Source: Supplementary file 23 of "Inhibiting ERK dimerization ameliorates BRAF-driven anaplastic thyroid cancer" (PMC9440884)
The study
The authors treat four human anaplastic thyroid carcinoma cell lines, two BRAF-mutant (8505c, OCUT2) and two RAS-mutant (CAL62, HTH83), with the inhibitor DEL-22379 or the MEK inhibitor U0126 and test tumour-related behaviours.

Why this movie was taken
It is one of 16 files, apparently four lines by four conditions (DMSO vehicle, 1 or 2.5 µM DEL-22379, 10 µM U0126). It carries no label. From file order it may be HTH83 with 1 µM DEL-22379, but line and treatment are unsure (OCUT2 is also possible). A confluent monolayer was treated with mitomycin C for 2 h to halt proliferation, scratched to make a cell-free gap, washed, and filmed in medium with 10% serum plus the compound. Single greyscale transmitted-light view, no fluorescent marker. 25 frames; the paper gives 20-24 h of recording, but the frame interval, printed clock and scale bar are absent.

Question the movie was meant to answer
How do the cells at the edges of the gap behave over time under this condition, and how does the cell-free area change?

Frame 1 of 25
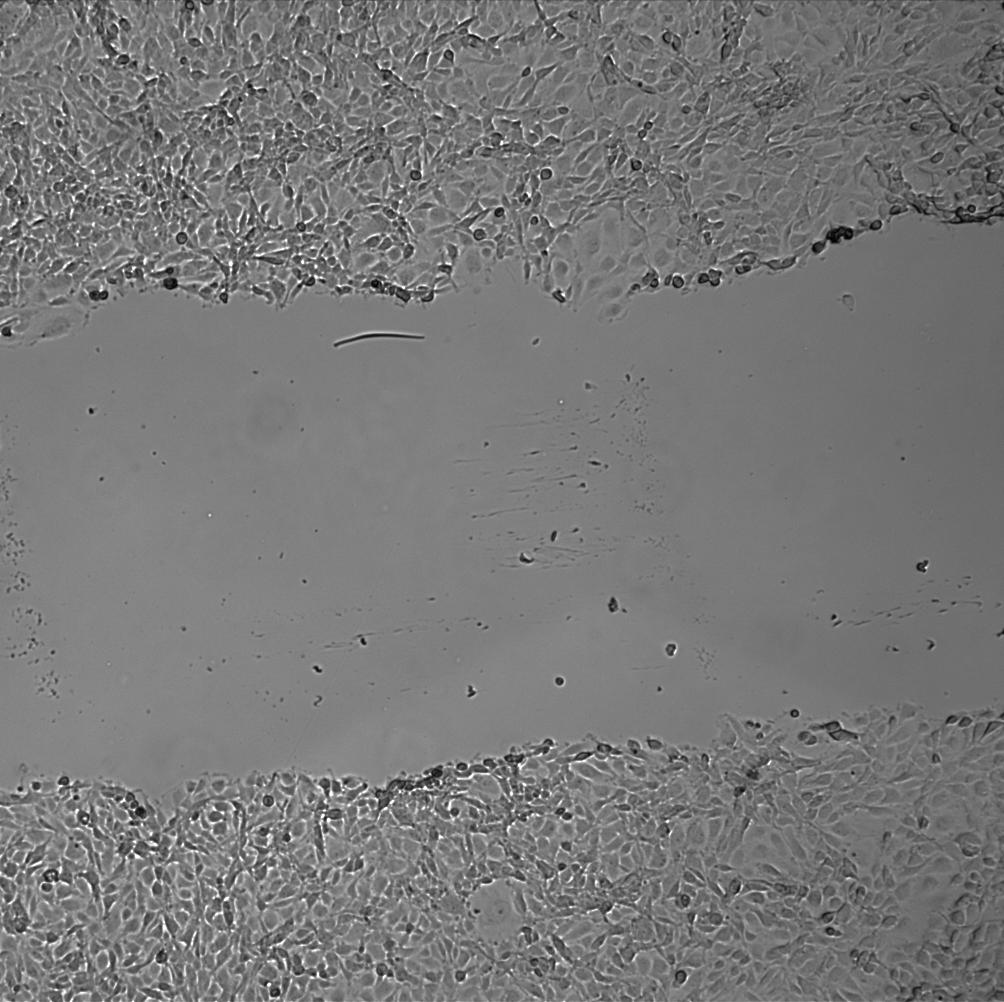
Two confluent sheets of anaplastic thyroid carcinoma cells face each other across a fresh scratch, and the movie asks whether they can migrate into it. Because mitomycin C has cross-linked their DNA to halt proliferation, closure should depend mainly on crawling and spreading. In other cell sheets, losing neighbours on one side lets edge cells push out actin-driven lamellipodia, grip the substrate through integrins and pull on the cells behind, with ERK signalling promoting protrusion and adhesion turnover. In these tumours mutant BRAF or RAS drives that pathway. DEL-22379 blocks ERK dimerization, which supports ERK's action on cytoplasmic targets, whereas U0126 blocks MEK upstream. The condition here is uncertain, so the movie alone cannot assign an effect to a drug.

At this point the system is wounded but has hardly begun to respond. The sheets are packed with polygonal and spindle-shaped cells, and the gap between them holds only scattered fragments and streaks, probably residue of scraped cells. Many margin cells are rounded, dark or bunched, as expected for cells torn or peeled back by the scratch; some may be dying. A few already have short, ragged protrusions, and one broad, flat cell lies spread at the upper sheet's margin, but neither sheet has a continuous advancing front.

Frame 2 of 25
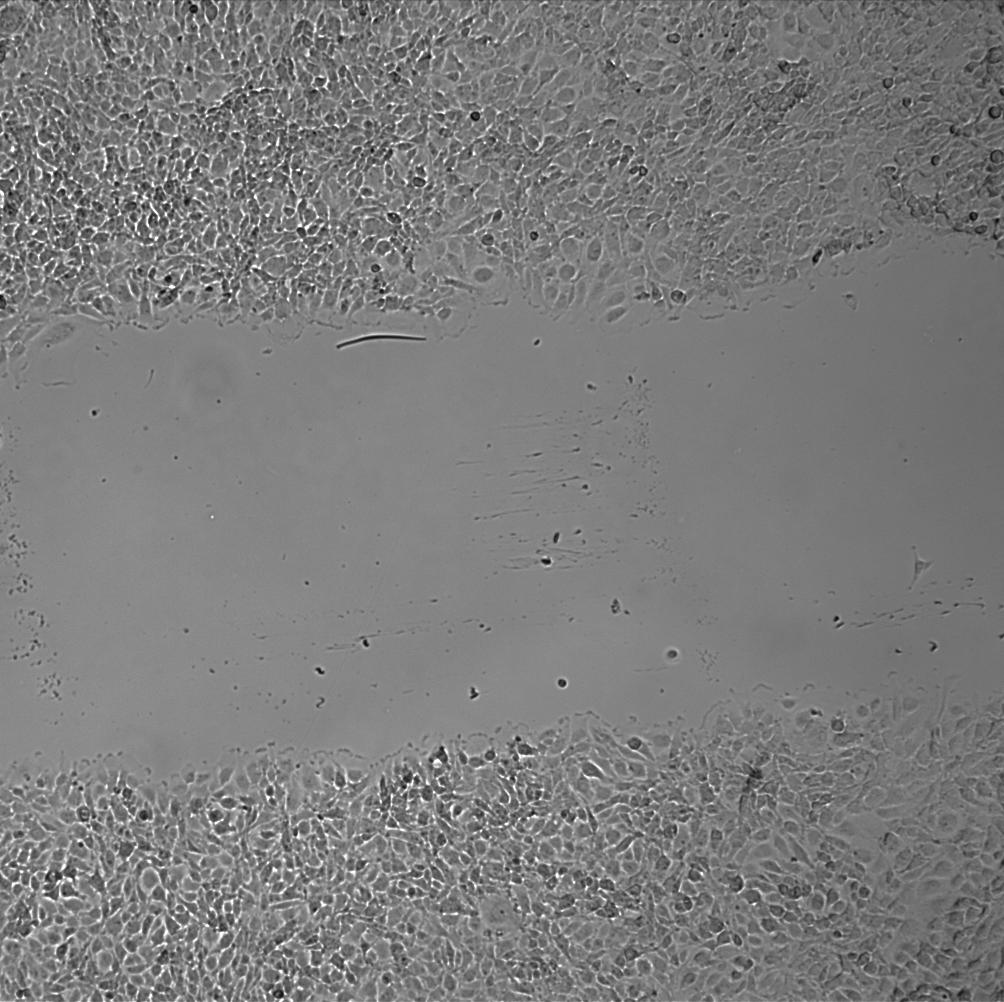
Both sheets have begun active spreading: where the margins were torn and rounded, cells now push thin lamellae with ruffled rims into the gap along most of its length. In other wounded sheets this reflects Rac- and Arp2/3-driven actin assembly at the free edge, so the treatment, whatever it is, has not prevented protrusion. The cell-free space has narrowed by roughly a tenth, with both sheets contributing. Much of this early gain is probably cells flattening rather than whole cells moving, because most cell bodies remain behind the lamellae.

Most of the dark, rounded cells that lined the margins are gone. Many have probably re-attached and spread, so fewer may be dying than I suggested, though some could have floated off. One compact cell stranded in the gap has become spread and angular, showing that the bare substrate supports adhesion. Behind the edges, many spindle-shaped cells have become more polygonal and closely fitted, as if the sheet is recovering from scratching and washing.

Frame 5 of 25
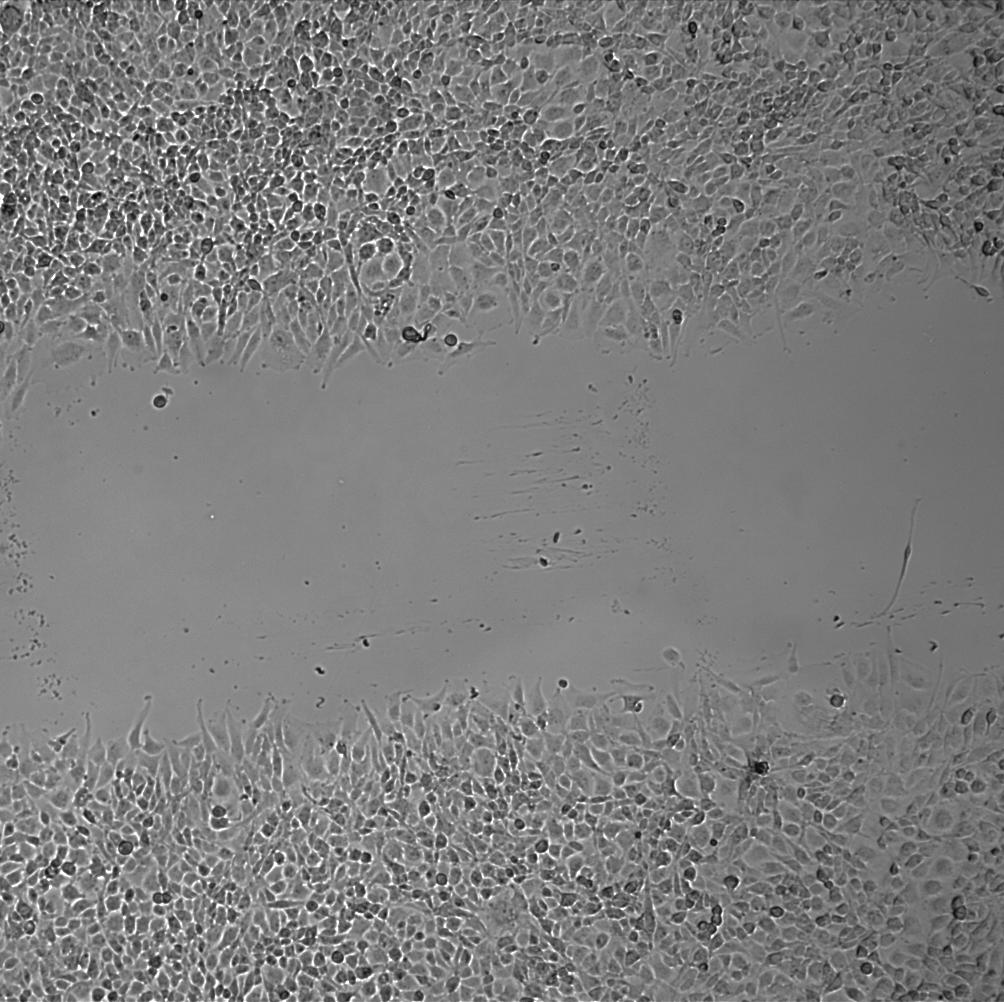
The margin cells have changed from spreading to directed crawling: broad, ruffled lamellae have largely given way to tapered spindles pointing into the gap, especially on the denser side of both sheets. Their bodies have moved forward with their tips, so this gain, nearly another fifth of the gap's original width, is no longer mostly flattening. The cells probably now confine actin assembly to a narrow front while myosin contraction pulls the body after it. Most remain packed beside neighbours, but the front is jagged, suggesting loosely coupled, mesenchymal-like movement.

The stranded cell has stretched into a long, thin bipolar spindle while its body has crept less than one body length toward the upper sheet. It extends far more than it progresses, perhaps because opposing ends pull equally or its adhesions release slowly; sheet cells have a free side to set direction. Near the upper margin, a loose cell appeared as a spindle, then rounded up, suggesting weak adhesion or early death; one cell says little about toxicity.

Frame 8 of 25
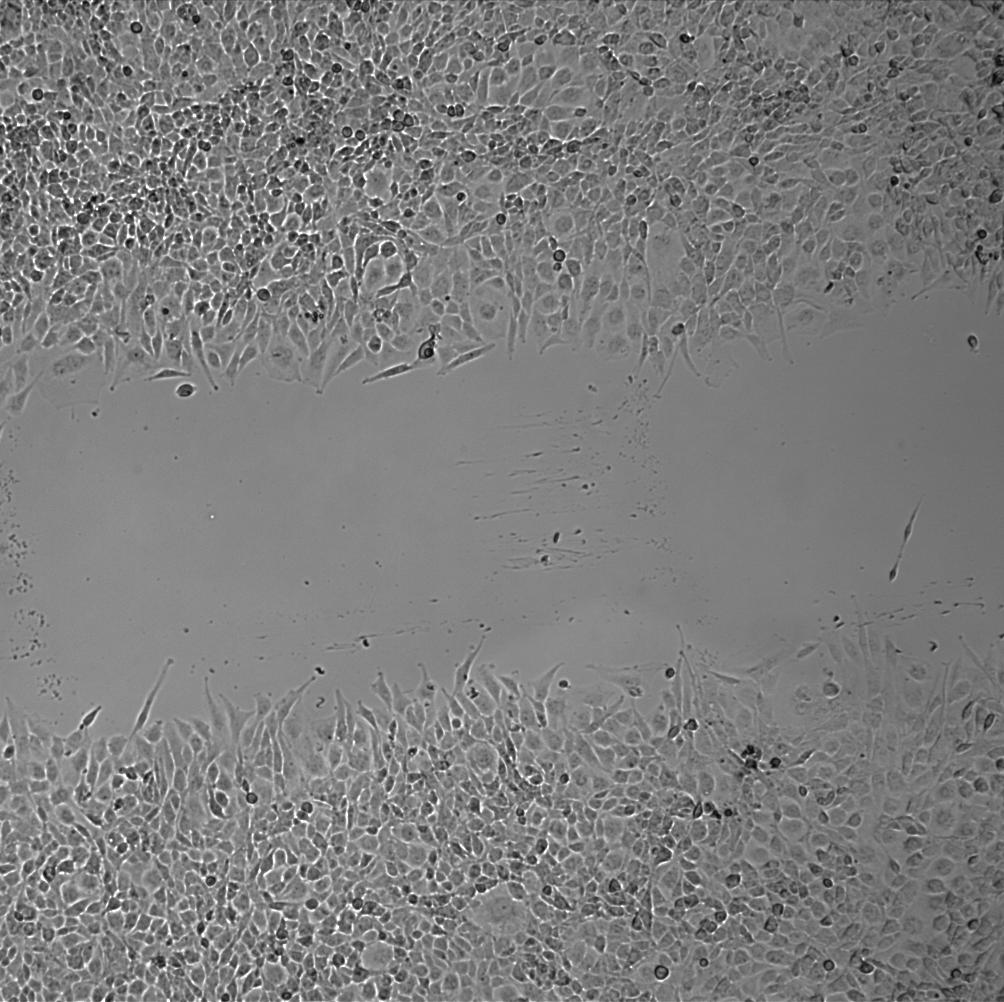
Both sheets creep forward by similar amounts, but in different styles. The lower sheet sends out the longest leaders: its margin cells stretch into long spindles aimed across the gap, and cells behind them elongate the same way, as if pulled by or following the leaders. In the upper sheet, several margin spindles lie along the edge or slant across it, so their crawling probably closes little distance. Together the sheets have taken only about another twentieth of the gap's original width, a sharp slowing, mostly by adding to existing spindles rather than by sending out free cells, so neighbours still hold loosely together.

The stranded cell finally released one end: after staying stretched, its lower process snapped back into a dark bulb and its body shifted toward the end still attached. Slow adhesion release followed by myosin contraction therefore fits its earlier stall, though one retraction is not yet sustained migration. The loose cell just ahead of the upper margin re-spread, then became compact again, so weak adhesion now looks likelier than the early death I raised.

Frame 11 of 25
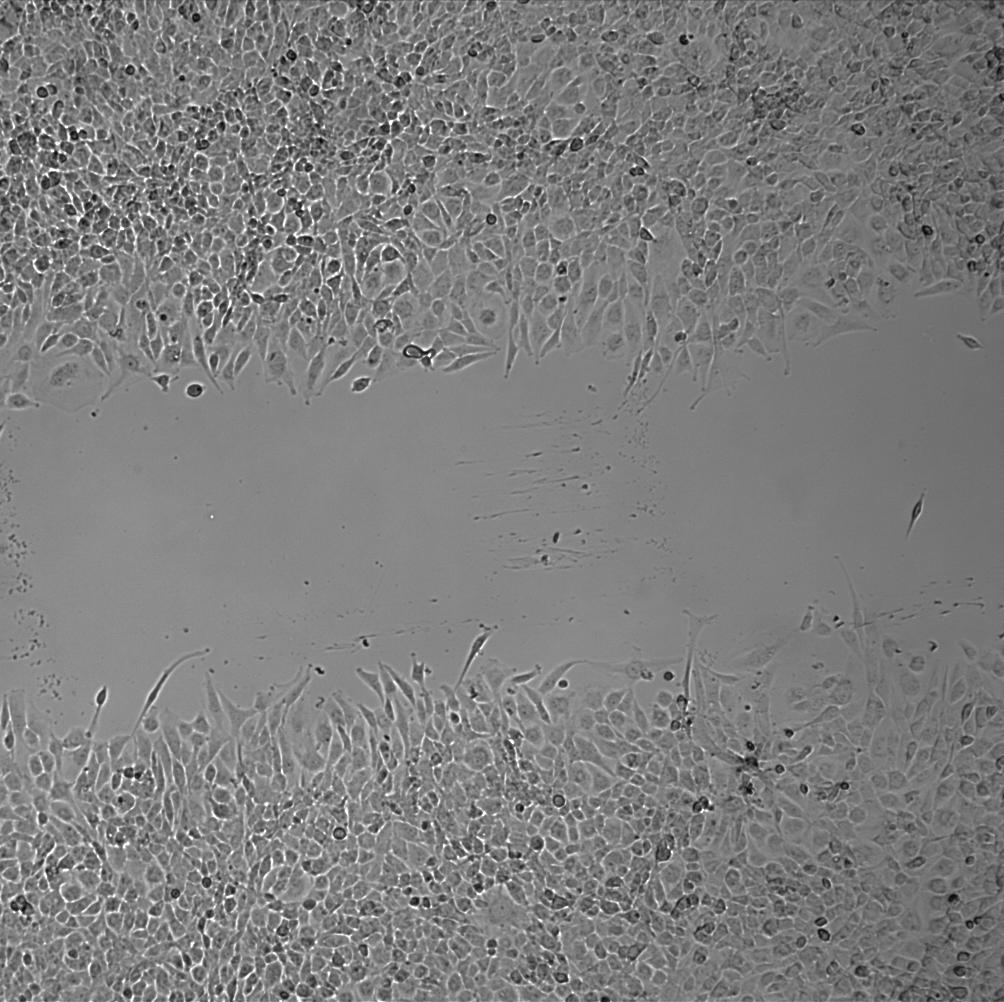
The sheets still advance, but slowly: the cell-free space loses only a few percent of its width, and much of the effort goes into reshaping and turning. In the lower sheet, some leaders now shift their bodies into their outstretched fronts and leave thin tails toward neighbours, so myosin-driven contraction is probably pulling them forward. Others extend without closing much distance: one long spindle bends sideways along the gap, and another cell sends a slender process well ahead.

At the upper margin, two edge-parallel spindles shorten into compact bodies, one nearly or fully separated from the sheet. Cell–cell contacts are therefore loosening in places, which qualifies my earlier view that few cells were breaking free. The loose cell nearby elongates, then rounds again, supporting weak, reversible adhesion.

The stranded cell reels in its bulbed tail and becomes a short spindle, its body displaced slightly toward the upper sheet: a completed release-and-contract step. Slow net closure alone cannot identify a drug effect.

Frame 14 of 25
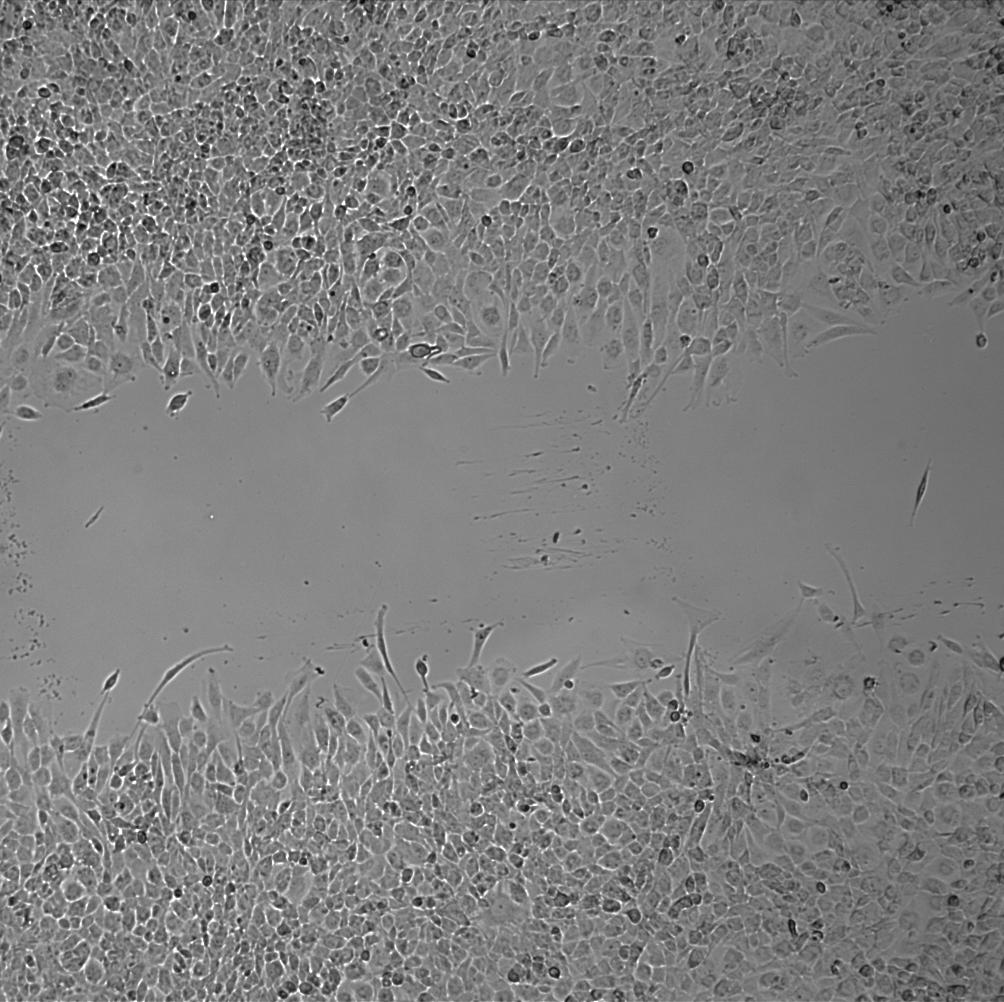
The cells are crawling without much collective gain: the gap loses only a few percent more of its width, while individual cells polarise and break ranks. At the upper margin, two compact cells re-spread into spindles. One turns repeatedly beside the sheet; the other moves into the gap, trailing a thin tether to its neighbours. A third slides along the edge, adding little closure, so direction rather than motility seems limiting here. Their re-spreading argues that the rounding was temporary adhesion loss, not death.

In the lower sheet, one new leader shoots out as a long spindle, another broadens its tip into a fan, probably through branched actin assembly, and a third shifts forward as its long tail thins or shortens.

The stranded cell elongates again and shifts further toward the upper sheet, so its earlier step now looks like the start of slow, persistent migration. A small, thin spindle, newly visible in open space, moves faster than the margin cells; it may be a loosely attached cell or drifting fragment.

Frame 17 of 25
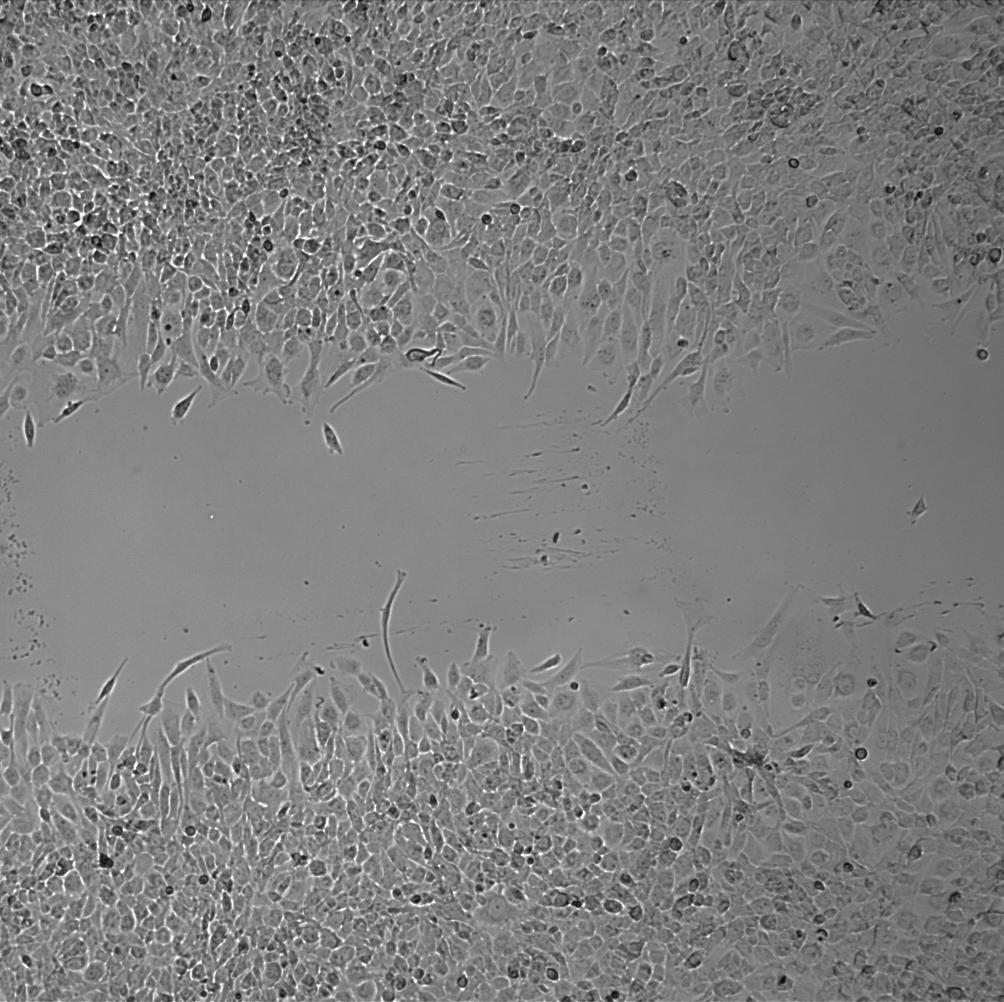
At the upper margin, one cell completes its escape: its link to the sheet stretches taut and then breaks, and the freed cell crawls further into the gap as a short spindle. The thin process stays with its neighbour, so the tether I called the escaping cell's trailing link probably belonged at least partly to the cell behind. A second loose cell pivots from lying along the edge to pointing into the gap, again showing that direction can change while motility persists.

Collective closure remains slight. In the lower sheet the leading spindle carries its body forward while its tail stays anchored, yet farther along, a long process held for most of the interval abruptly collapses into a dark, compact body, probably when its front adhesions failed under contraction.

The stranded cell keeps advancing toward the upper sheet for most of the interval, then shortens and slips back by about a body length in a single step. Its migration was persistent but not irreversible; this is its first clear reversal. The thin free spindle quickly leaves view, favouring drift over crawling.

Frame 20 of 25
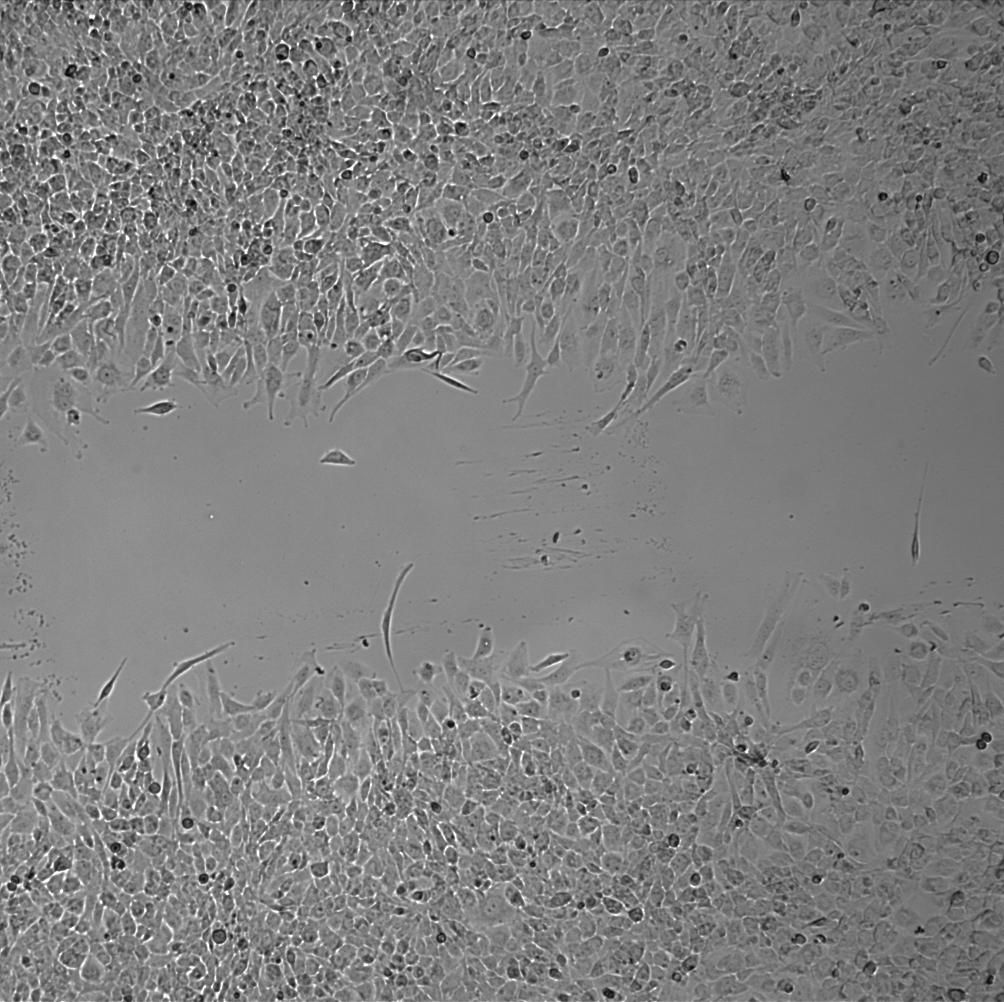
The cells stay motile, but most of their work now goes into changing shape and direction, so the sheets barely narrow the gap. The escaped cell near the upper sheet shows this best: its spindle contracts into a compact body, then re-spreads as a wedge with its broad edge facing the gap. It has probably exchanged a narrow tip for a wider zone of branched actin, yet it moves only about half a cell length.

Of the other loose cells, one swings back to lie along the upper margin, another flattens from a spindle into a polygon, and a third rounds up beside a broad margin cell whose lamella extends forward. At the lower sheet, the long leader's tip edges forward without its body following. The collapsed process is now a small dark bead, consistent with further retraction or death, while the cell or cell pair beside it comes free of the sheet as a small, flat, two-lobed body.

The stranded cell stretches again, its body continuing toward the lower sheet while a thin process lengthens the opposite way. It therefore sustains its reversed direction rather than wavering, as if it had switched its working front from one end to the other.

